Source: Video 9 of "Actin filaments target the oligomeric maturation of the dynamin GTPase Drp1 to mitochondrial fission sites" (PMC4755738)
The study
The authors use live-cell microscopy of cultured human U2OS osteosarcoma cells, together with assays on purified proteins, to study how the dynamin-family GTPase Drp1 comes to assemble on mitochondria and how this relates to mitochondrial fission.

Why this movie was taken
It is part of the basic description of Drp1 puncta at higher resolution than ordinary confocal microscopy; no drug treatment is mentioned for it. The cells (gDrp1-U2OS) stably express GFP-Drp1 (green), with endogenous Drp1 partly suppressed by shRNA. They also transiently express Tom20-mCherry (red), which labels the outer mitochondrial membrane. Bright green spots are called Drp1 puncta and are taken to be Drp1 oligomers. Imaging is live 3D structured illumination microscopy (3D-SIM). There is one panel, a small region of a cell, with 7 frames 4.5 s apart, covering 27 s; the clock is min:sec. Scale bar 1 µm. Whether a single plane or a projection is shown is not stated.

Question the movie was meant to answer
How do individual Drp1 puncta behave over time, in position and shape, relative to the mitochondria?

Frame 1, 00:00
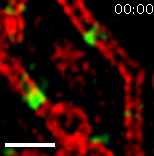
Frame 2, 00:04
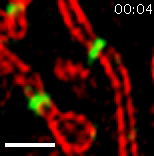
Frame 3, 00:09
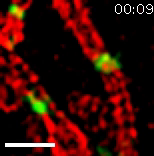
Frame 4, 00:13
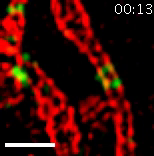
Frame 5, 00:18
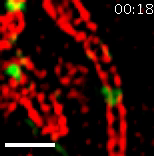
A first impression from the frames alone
Drp1 assembly travels one way at nearly constant pace, probably sliding along its tubule while being remodelled. Seen: the assembly advances about 0.3 µm in most 4.5 s intervals and about 0.5 µm in one, never reversing, for about 1.8 µm by 00:22. It changes form throughout (spot, bar, patch, split, cup, lopsided pair). A weak spot ahead goes from about 1.9 to about 1.3 µm away (00:04 to 00:13), and the narrow end of the swelling behind falls farther back (roughly 0.6 µm at 00:13, over 1 µm at 00:18). Both markers changing in the sense expected of sliding makes pure carriage less likely. Inference: a persistent direction is unlike a random walk. Pulling by a contact such as ER or actin, or treadmilling (subunits added in front, lost behind), would both fit the constant reshaping. Neither marker is certain to be the same piece of membrane over time.

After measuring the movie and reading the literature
A Drp1 cluster travels along a mitochondrion
In the one clip examined, a cluster of the division protein Drp1 moves about 1.8 micrometres one way along a mitochondrial tube in 22 seconds while changing shape; the source paper already describes this movement, and the pixels do not settle whether the cluster slides over the membrane or is partly carried by it.

The test that would decide the reader's interpretation, a marked patch of outer membrane beside the assembly, cannot be run on this movie. My substitute, following Tom20 texture between frames, was inconclusive.

What is seen is solid but rests on one assembly on one tubule. Drp1, the GTPase that helps divide mitochondria, forms a bright cluster that advances in 6 of 6 intervals by 0.26 to 0.56 µm, net 1.81 µm by frame 6, about 80 nm/s. Pace varies about twofold and the last frame holds two puncta. The reshaping is real and also appears in the authors' Drp1-only panel. Stage drift fails, since another punctum hardly moves in frames 1-5 and a third moves the opposite way.

The two markers disagree. The weak Drp1 spot ahead holds position in frames 2-4 while the gap shrinks to 1.3 µm, which favours sliding. The end of the swelling behind lags in frames 3-5, but it keeps pace with Drp1 in frames 2-3 and 5-7, as expected if the tubule carries the cluster or if membrane widens behind a moving constriction. Texture behind the cluster also moves forward in frames 2-3 and not in 5-6. I put sliding at about 0.6 and carriage at about 0.27.

Similar travel appears in 2 of 4 other movies, both selected by the authors for motility. Video 6 has 9 of 11 forward steps at 4.5 s spacing, with a final reversal. Video 10 advances and then slows. Videos 7 and 8 show no such run at their fission puncta.

The source paper already contains the finding. Figure 5A is this clip; the text reports directional translocation and distortion, Figures 3 and 5 supplement 1 plot velocities, and the Discussion proposes walking and treadmilling. Figures 4 and 10 add no motility.

The nearest outside paper is Zollo and colleagues (2026): over 200 DRP1 tracks, free diffusion without detectable drift, and photoconversion evidence against treadmilling. Their diffusion coefficient predicts 0.37 µm rms in 22.5 s, well short of 1.8 µm. That contrast is all that is left, and one chosen clip with an unmeasured membrane cannot carry it. What drives the motion, whether ER, actin, microtubules or GTP use, is untested.

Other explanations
1) Carriage by the tubule, or a travelling width change with Drp1 at its front: about 0.27 as main cause. For: boundary keeps pace in frames 2-3 and 5-7; texture behind fits +25 px in frames 2-3 (r 0.72, null 95% 0.58) with Drp1 +18. Against: boundary stalls in frames 3-5; texture in frames 5-6 fits -6 to -8 px (r up to 0.66) with Drp1 +24. A moving constriction that lets membrane widen behind it would look similar.
2) Unbiased diffusion: about 0.08. D = 0.003 µm²/s gives axial rms 0.37 µm in 22.5 s against 1.8 µm. But this clip was selected, and cells, expression and assembly size differ.
3) Separate puncta appearing in turn: about 0.05. For: 4.5 s gaps, changing form and intensity. Against: one dominant assembly in each of frames 1-6.
4) Stage drift or display artefact: below 0.03.
Mechanisms: treadmilling was proposed by the source but Zollo 2026 says photoconversion rules it out for their stable oligomers, while not fully excluding assembly/disassembly. ER/actin pulling has no marker here.

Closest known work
PMC4755738 (source; opened by passages and figures): same clip, same one-way movement and reshaping, walking or treadmilling proposed. Differs: membrane called stationary, not measured.
PMC13364638 (Zollo et al., Nat Cell Biol 2026; opened), nearest outside paper: SIM of DRP1 in U2OS, corrected for mitochondrial movement; oligomers travel along mitochondria in helical-like paths and stall at constrictions; 202 tracks, D = 0.003 µm²/s, no detectable drift; photoconversion argues against treadmilling; MID49/51 promote motility. Differs: average motion is diffusive, arcs around 900 nm are too short to encircle an unconstricted tubule; here one selected larger-looking assembly makes a longer one-way run.
PMC7479153 (abstract only): GFP tagging alters Drp1 oligomer dynamics, a caution.
Left as new: only an unproved contrast between one run and that average.

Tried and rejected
Tom20 texture matching: recovers imposed shifts on a noisy copy of one frame (-10, 0, 10, 18 px), but flipped templates reach r 0.38 median, 0.58 at 95%; most real windows lie within that null and the few above it conflict, so it proves neither sliding nor carriage. Width boundary as fixed marker: rejected, it moves with Drp1 in part of the clip. Random-walk sign count: not used, because the clip was chosen for movement. Stage drift: rejected. Automatic thresholding lost Video 8's puncta after frame 6, so only its pre-fission frames were measured.

